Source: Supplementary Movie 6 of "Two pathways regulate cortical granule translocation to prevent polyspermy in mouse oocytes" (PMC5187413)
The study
The authors film live mouse oocytes going through meiotic maturation in culture and ask how cortical granules, vesicles whose release after fertilization changes the zona pellucida around the egg, are moved inside the cell. They perturb the cytoskeleton, motor proteins and Rab proteins.

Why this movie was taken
It is the myosin Va perturbation. One oocyte expresses a dominant-negative tail construct of the motor myosin Va (MyoVaLT; the construct is mCherry-tagged, but only one greyscale channel is shown). The bright signal should be GFP-Rab27a, the study's live marker for cortical granules; the caption does not name it. Single panel, confocal; the methods describe maximum projections of typically three 0.65 µm sections. The clock is hh:mm, from -01:25 to 12:30, about 5 min per frame; zero is probably nuclear envelope breakdown, but this is not stated for the movie. No scale bar is visible in the frames provided.

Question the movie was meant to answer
When myosin Va function is disturbed, how are cortical granules distributed between the cell centre and the cell edge over meiotic maturation?

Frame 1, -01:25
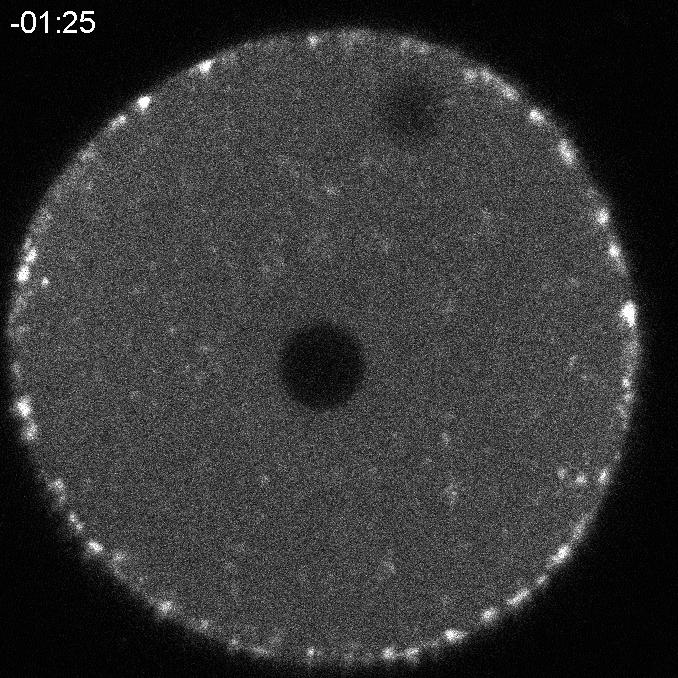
This is a mouse oocyte before meiotic maturation, and its cortical granules must sit beneath the plasma membrane so that their contents can modify the zona pellucida after fertilization. Rab27a marks the granule membrane. In melanocytes, Rab27a recruits myosin Va through an adaptor to carry organelles along actin (PMC11189624), and mouse oocytes build a cytoplasmic actin network along which myosin Vb moves Rab11a vesicles outward (PMC5021521). The tail construct lacks the motor domain, so it should occupy myosin Va's binding sites and block transport. The test is whether granules still reach the cortex or stay inside.

At this point the oocyte already holds a cortical store: bright GFP-Rab27a puncta and clusters stud almost the whole circumference, unevenly spaced, and the outermost layer carries about two-thirds of the punctate signal. The interior holds only faint, scattered puncta over a diffuse haze, probably soluble Rab27a. That is unusual, because mouse oocytes at this stage generally hold most granules in the cytoplasm (PMC6310882), and the study's control at a similar clock time has only about a third at the edge. Whether the tail, the oocyte's age or chance explains the early cortical store cannot be told from one cell. The sharp dark sphere near the centre is probably the nucleolus, which excludes the reporter, inside a nucleus whose boundary is not visible. That fits an oocyte still in prophase arrest, as does the negative clock.

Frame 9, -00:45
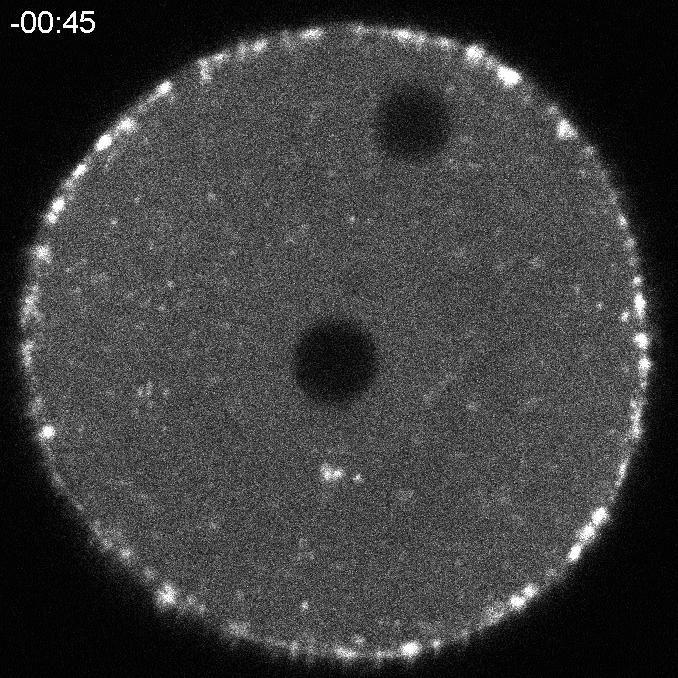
The oocyte keeps its visible cortical granules at the cortex over these 40 minutes, and the store brightens. The GFP-Rab27a rim persists all the way round and its punctate signal rises by nearly half, while the diffuse cytoplasmic signal rises only about a tenth. More granules may be arriving, or existing ones may be gaining reporter; the frames cannot separate these. The interior puncta show no lasting build-up, so any block of delivery by the myosin Va tail is not yet visible. Granules already docked would not depend on fresh transport, which may explain why none are lost. The clusters differ from frame to frame, as do the interior spots: a bright group now sits between the central sphere and the cortex but was not evident five minutes earlier. These granules may be moving or drifting through the thin optical section.

The earlier nucleolus label needs more caution. A second dark sphere near the cortex has come into focus, and one of the two is probably an injected oil droplet. A nucleolus should disperse around nuclear envelope breakdown, whereas oil should persist.

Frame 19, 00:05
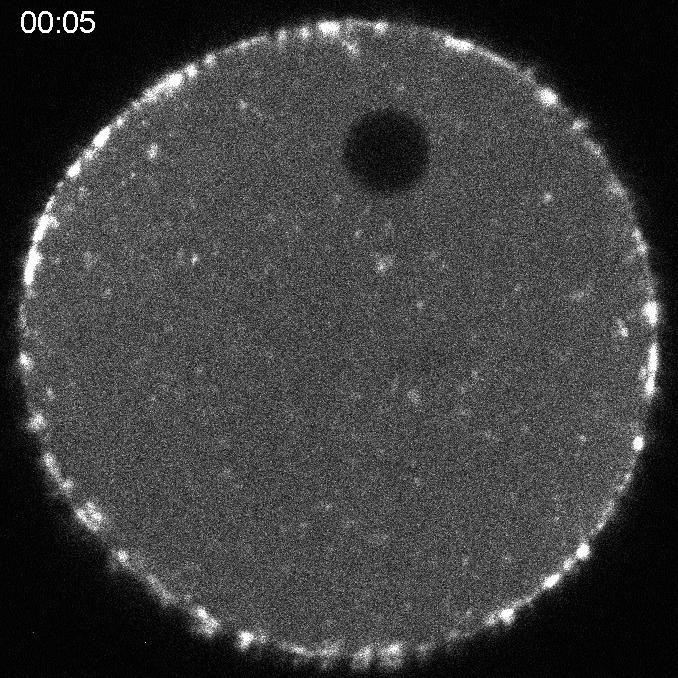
The oocyte is probably entering meiosis now. Its central dark sphere stays sharp until -00:20, is smaller and fainter from -00:15 to -00:05, and is gone at 00:00, while the sphere nearer the cortex persists. That order fits a nucleolus dispersing as Cdk1 activity rises and the nuclear envelope breaks down, and supports reading the clock's zero as that event and the peripheral sphere as oil. A focus shift remains possible, since the peripheral sphere itself blurred before sharpening again. The envelope is not visible, probably because soluble GFP-Rab27a already fills both compartments.

The granules show no abrupt response to this transition. The cortical GFP-Rab27a rim remains nearly continuous and keeps brightening slowly, by about a fifth over these 50 minutes, and the interior holds only scattered puncta that come and go between frames, with no central accumulation. The study's control oocyte still holds many interior puncta at this stage. Here few are left to deliver, so a delivery defect caused by the myosin Va tail would be hard to see.

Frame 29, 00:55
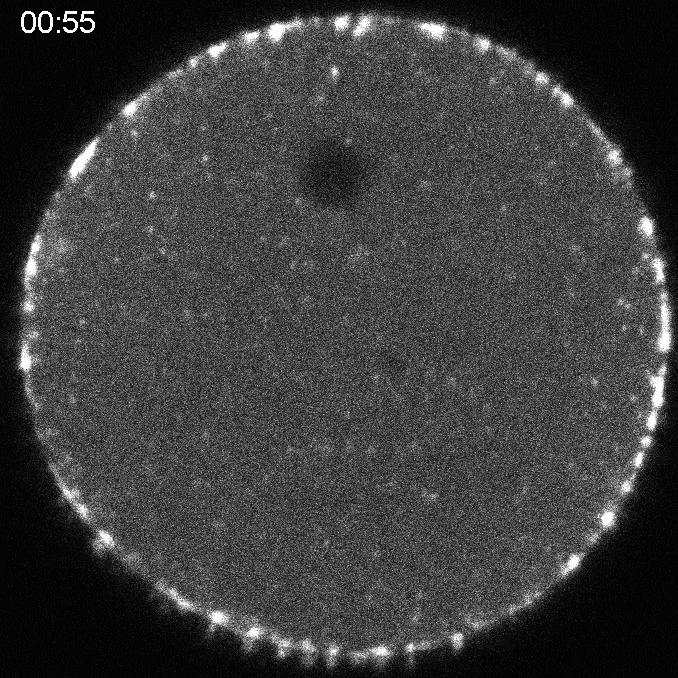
The oocyte keeps its granules at the cortex through the first hour after the presumed envelope breakdown. GFP-Rab27a still lines almost the whole cortex in uneven clusters, and the rim is now roughly twice as bright as at -01:25, while the interior carries only sparse, faint puncta that differ from frame to frame and do not collect at the centre. If the myosin Va tail is stalling granules inside, they have not yet built up detectably. The rim may still be gaining granules, or its granules may be recruiting more reporter. The study's control oocyte also gains rim signal over this period, but loses interior puncta as it does so; here the interior hardly changes. The rim clusters rearrange between frames, but oocyte rotation and focus drift could contribute, since the oil droplet also shifts position and sharpness.

The nucleolus has not returned, even when the droplet comes back into sharp focus, which strengthens the case for true dispersal over a focus shift. A small, faint dark patch near the cell centre at 00:40 and 00:55 could be condensed chromosomes or an early spindle region excluding the reporter, but without a DNA label this is a guess.

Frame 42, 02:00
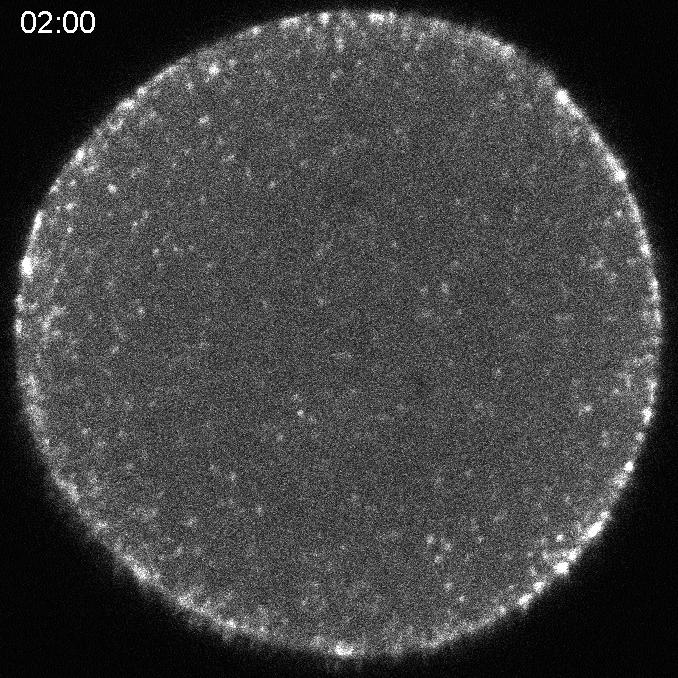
The oocyte's granule population is starting to spread inward from the cortex, the first visible change in its distribution. Until about 01:25 GFP-Rab27a stays mostly in a tight, clustered rim. From 01:40 small puncta multiply just beneath it, and by 02:00 they form a loose subcortical band around most of the cell while the rim clusters look smaller and dimmer. The centre remains sparse, so granules are not collecting there yet.

Loss of rim signal alongside the gain beneath it suggests that cortical granules are detaching, probably because the myosin Va tail weakens their hold on cortical actin. In melanocytes, the equivalent tail lets melanosomes fall back from the periphery. Interior granules stalled short of the membrane could also contribute, and individual tracks cannot be followed at this sampling. The oil droplet fades from view, so a focal shift may exaggerate the band, although the cell's outline stays about the same size, which argues against a large one.

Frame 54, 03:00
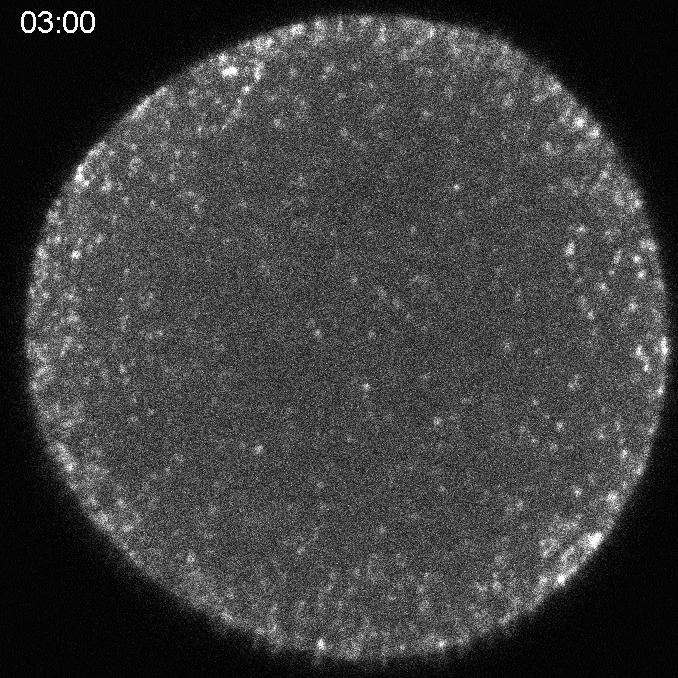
The cortical granules continue to spread inward, and the subcortical band becomes broader and denser over this hour. At 02:00 much GFP-Rab27a still sat in a tight rim. By 03:00 that rim is patchier and dimmer, and puncta fill a zone roughly a tenth of the cell's diameter deep around most of the circumference. The change is gradual, and some cortical clusters stay bright, so loss of attachment is uneven. The centre stays sparse: granules have not yet collected there.

This supports weakened retention at the cortex, probably because the myosin Va tail displaces working motors. Granules halted on their way outward could still add to the band. The edge looks softer, so focus may contribute, but the nearly unchanged cell diameter makes a purely oblique view of the cortex unlikely.

Some puncta form curved rows reaching inward from the cortex at 02:50 and 03:00. They may follow cytoskeletal tracks or the border of an excluding structure, but neither is labelled.

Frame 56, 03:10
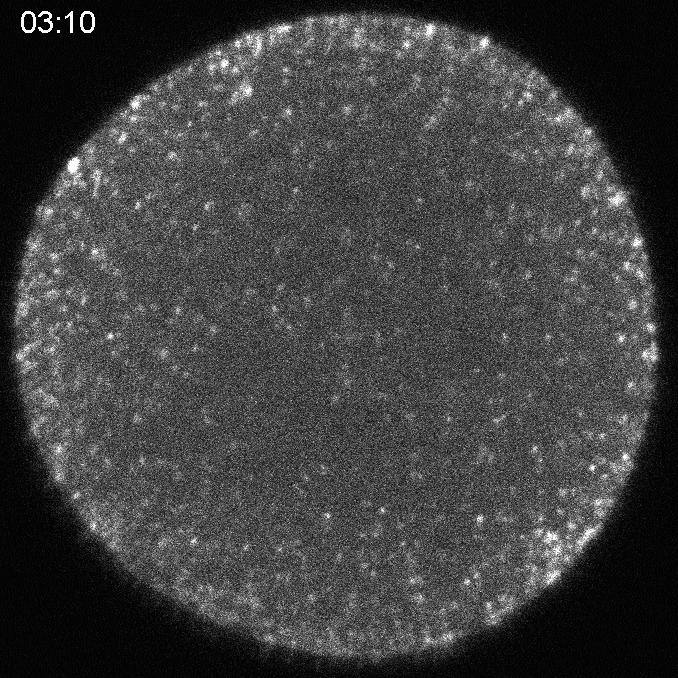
The granules keep the same overall distribution over these ten minutes: a dense subcortical band, a patchy rim with some bright clusters, and a sparse centre. The inward spread is therefore slow, and any net movement is smaller than the frame-to-frame rearrangement.

Turnover within the band is uneven. Most individual puncta cannot be matched across five minutes, so they are moving or leaving the thin section, yet one dense patch at the cortex persists in all three frames. Its brightest GFP-Rab27a signal lies at the rim at 03:00 and is shared with puncta just beneath it by 03:10. That would fit local loosening from the cortex, but the patch's granules could also simply be shuffling. Its persistence suggests they are still loosely held, perhaps by remaining actin links or crowding.

The curved rows noted at 03:00 are not recognisable by 03:10, which weakens the idea of a stable track or excluding border.

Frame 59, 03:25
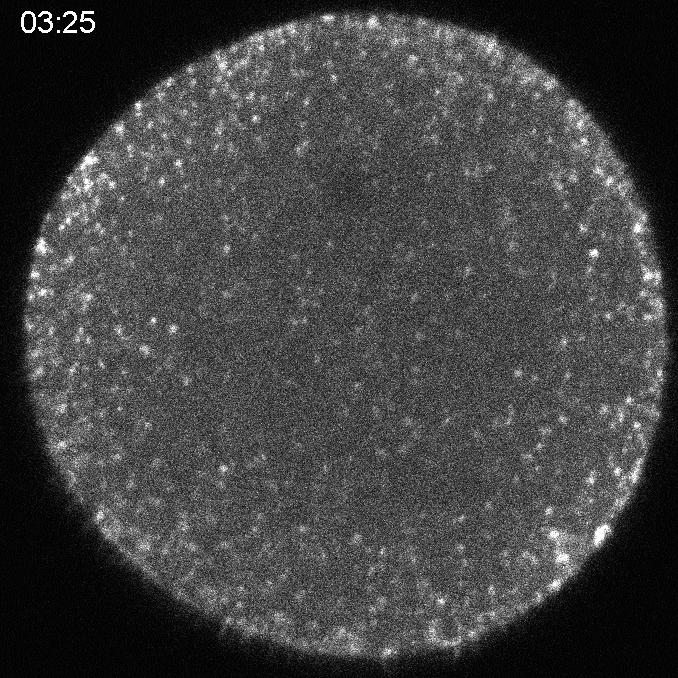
The granules keep exchanging between the rim and the layer beneath it, with no clear net inward advance in these 15 minutes. The GFP-Rab27a band stays dense and the centre sparse, so any retention lost to the myosin Va tail still shows as a slow drift that local reshuffling hides.

Two cortical patches show the exchange. In one, a compact bright cluster at 03:10 broadens along the rim by 03:15, and by 03:25 many separate puncta lie beneath it, as if a clump were coming apart. The rim there stays about as bright, however, so some of those puncta probably came from elsewhere. In the persistent patch described at 03:10, the brightest signal is back at the rim by 03:15 and stays there, while bright puncta remain just beneath it and neither layer shows a net change. That gives no support for the loosening I suggested there. Granules may be recaptured by remaining actin links or motors, or different granules may be entering the thin section; five-minute sampling cannot tell these apart.

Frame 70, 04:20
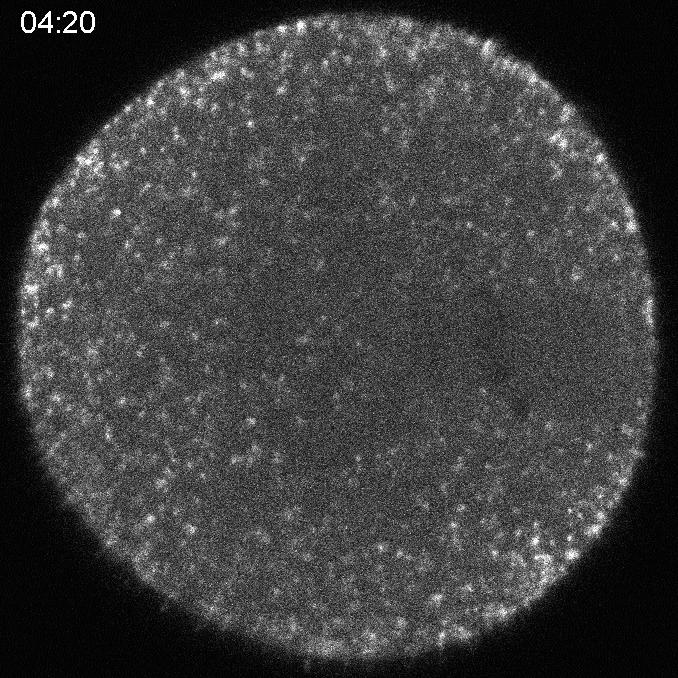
The cortical granules loosen further and spread unevenly around the cell. GFP-Rab27a puncta now extend deeper on the side away from a widening granule-poor region, where the band fades gradually toward the interior instead of ending near the cortex. The long-lived cortical patch, brightest at the rim at 03:25, is mostly beneath it by 03:45 and a dimmer, looser group by 04:20. Its rim loses signal first and the layer beneath it later, which supports local detachment more than the steady exchange seen until 03:25. That is consistent with the myosin Va tail eroding cortical hold, though many rim granules remain and the centre is still sparse.

From about 04:00 the oocyte shows a darker, granule-poor zone running from beside the centre toward one stretch of thinned cortex, with small dark spots and streaks inside. These may be chromosomes within a spindle that excludes granules, a plausible stage for meiosis I. In normal mouse oocytes, granules are also cleared from cortex near the chromosomes, but this thinning is too slight to call that. Cell rotation or a focal shift could have brought the zone into view.

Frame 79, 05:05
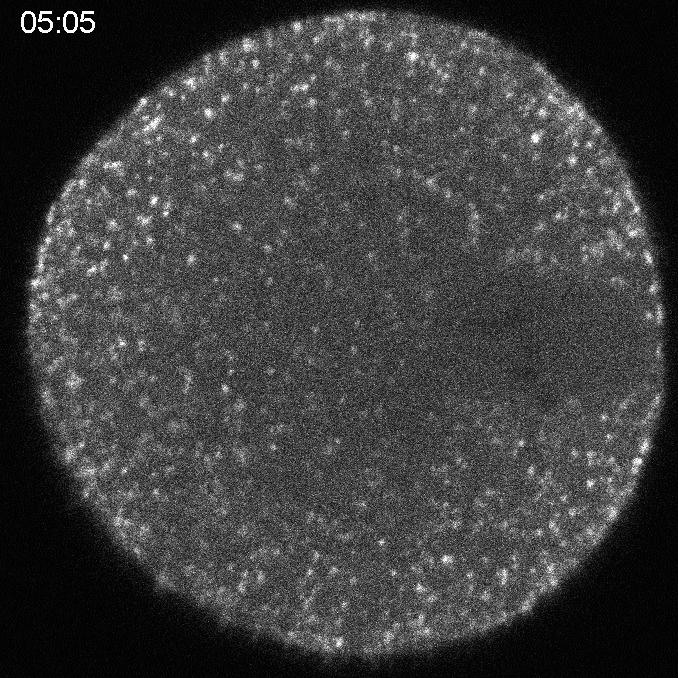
The oocyte now shows a better-defined granule-free zone, probably the meiosis I spindle and the cytoplasm around it moving toward the cortex. The zone persists throughout these 45 minutes and its edges sharpen, with GFP-Rab27a puncta bordering it from the cell's interior almost to the membrane. That makes a brief focal shift or rotation less likely than I allowed at 04:20. Its small dark spots form a short row facing the nearest cortex, as chromosomes at the spindle equator might, and they lie slightly closer to that cortex by 05:05. Without DNA or tubulin labels this remains a guess. The rim beside the zone still carries scattered granules, so cortical clearing is incomplete.

Elsewhere granules continue to leave dense clusters. Opposite the zone, bright rim groups persist through 04:55 but are weaker at 05:05, while separate puncta occupy a deep layer beneath. This fits continued loss of cortical retention under the myosin Va tail, although rim brightness fluctuates and the centre is still sparse.

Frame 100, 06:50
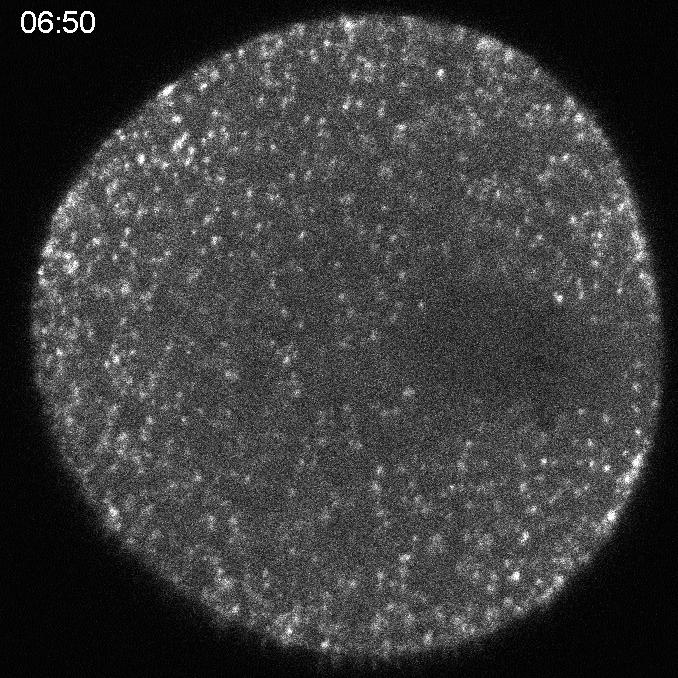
The granules now sit through more of the oocyte's volume, with GFP-Rab27a puncta scattered well inside the subcortical band and somewhat more evident around the centre by 06:50. They still grade from dense near the cortex to sparse inside, so they have dispersed rather than gathered centrally. This fits weakened cortical retention by the myosin Va tail, but the hold is not lost: opposite the granule-free zone, a rim cluster is bright from 05:25 to 05:55, looser at 06:15, and bright again at 06:35. Local recapture, or granules crossing the thin section, could explain that.

In the granule-free zone, the dark spots line up parallel to the nearest cortex and are clearest from 05:25 to 05:55, as chromosomes on a metaphase I plate of a radially oriented spindle might. The approach seen up to 05:05 has stalled: the row stays about a fifth of the cell's diameter from the cortex. The facing rim thins to less than half the average for the whole edge around 05:30 to 06:00 and then partly refills. By 06:50 the row is fainter and the zone's cortical end less clear, perhaps because the spindle tilted out of the section. No chromosome separation or polar body is visible.

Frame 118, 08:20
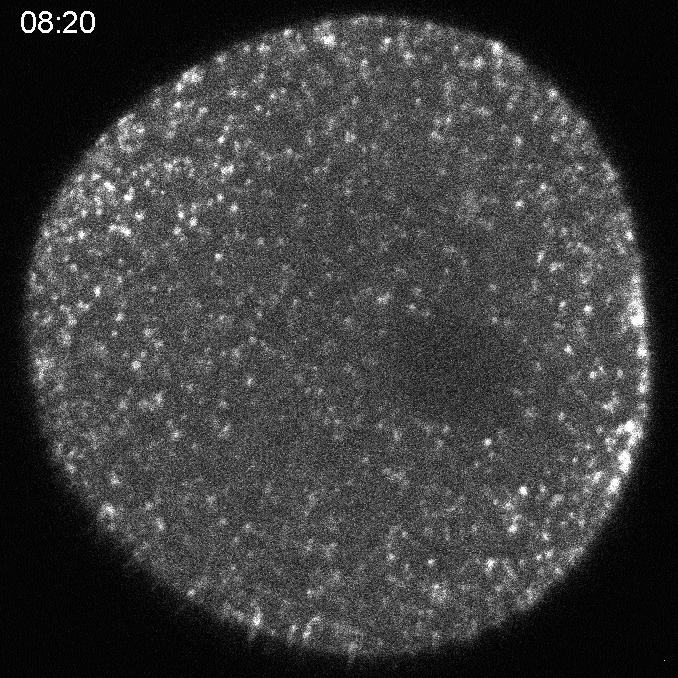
The oocyte's granule-free zone shrinks back from the cortex, and granules fill the gap. At 06:50 the zone still tapers toward a thinly covered stretch of membrane. From about 07:20 GFP-Rab27a puncta gather between its outer end and the rim, and by 08:20 it is a compact oval well inside, its outer end about a seventh of the cell's diameter from a nearly continuous, bright rim. While this happens, the dark spots that may be chromosomes do not retreat: from 06:55 to about 07:30 they sit at the zone's outer end, slightly nearer the cortex than before. That favours a spindle whose outer part tilted or drifted out of the section over one that withdrew as a whole. The spots are no longer recognisable by 08:20, so later withdrawal stays possible, and no polar body is visible.

The facing rim rises from below the average for the whole edge to about three times it, which argues against progressive clearing of this cortex. Granules may have spread in sideways or been captured there, showing that some cortical hold survives the myosin Va tail, though a new plane through better-covered cortex could look the same. On the opposite side, granules remain a deep, loose layer, so retention is uneven. The centre is still sparse.

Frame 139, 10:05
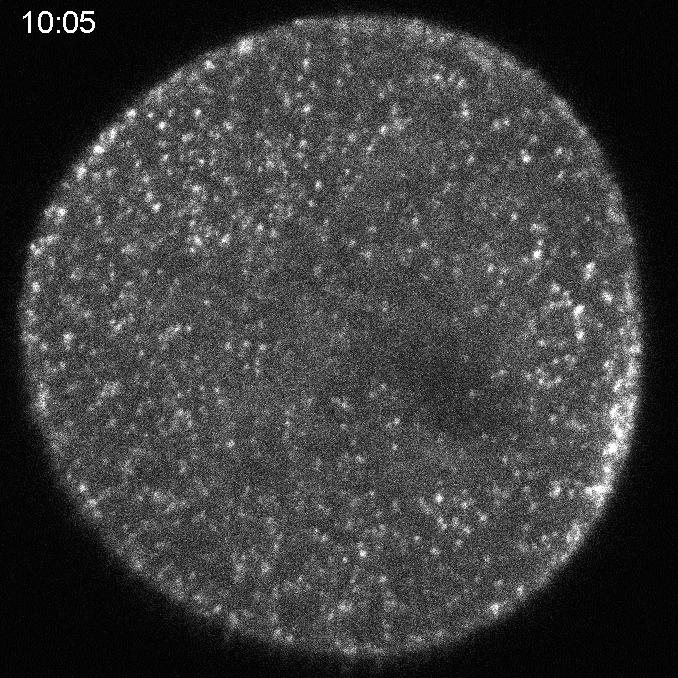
The granules become more evenly spread through the oocyte, mainly on the side opposite the granule-free zone. There, GFP-Rab27a puncta form a dense subcortical layer at 08:20 that stays crowded to about 09:15. By 09:45 and 10:05 puncta lie deeper and more thinly spaced, some approaching the centre. This fits continued dispersal under weakened retention by the myosin Va tail, though a short bright row remains at that rim at 10:05.

The cortex facing the zone behaves differently: it keeps a bright rim throughout, with many puncta just inside. That persistence makes a brief change of plane a poorer explanation for the coverage noted at 08:20. Some cortical hold or recapture probably survives locally, independent of myosin Va or through incomplete inhibition.

The zone remains inside as an oval and is smaller and fainter at 10:05, with puncta at its margins. The spindle, if this is one, may be leaving the section. No polar body is visible, so completion of meiosis I cannot be inferred.

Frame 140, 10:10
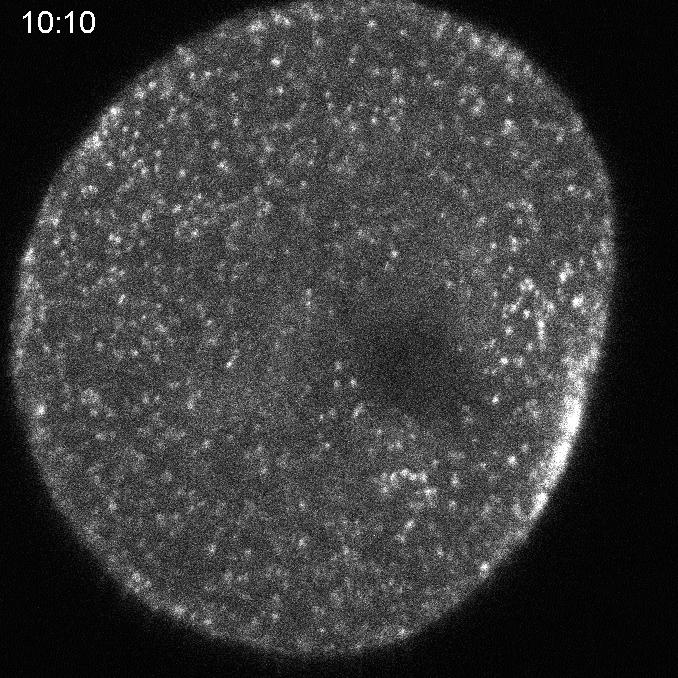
The oocyte abruptly changes shape, its fastest change so far. In five minutes it goes from nearly round to oval as the cortex facing the granule-free zone flattens and draws inward. This is probably actomyosin contraction, and at about ten hours after presumed envelope breakdown it could mark anaphase I onset or the start of polar body extrusion. No furrow, polar body or chromosome separation is visible, so pressure from outside or an out-of-plane event remains possible.

The flattened rim's GFP-Rab27a signal condenses from separate clusters into a thin, intense band. Contraction probably crowds granules already there, since fresh delivery would have to be very rapid; a changed view of the cortex could contribute. Nearby puncta groups and the zone shift inward with the membrane, which suggests bulk cytoplasmic movement rather than motor transport. Elsewhere, puncta remain dispersed.

The zone is broad and dark again, so its fading at 10:05 was not a lasting loss.

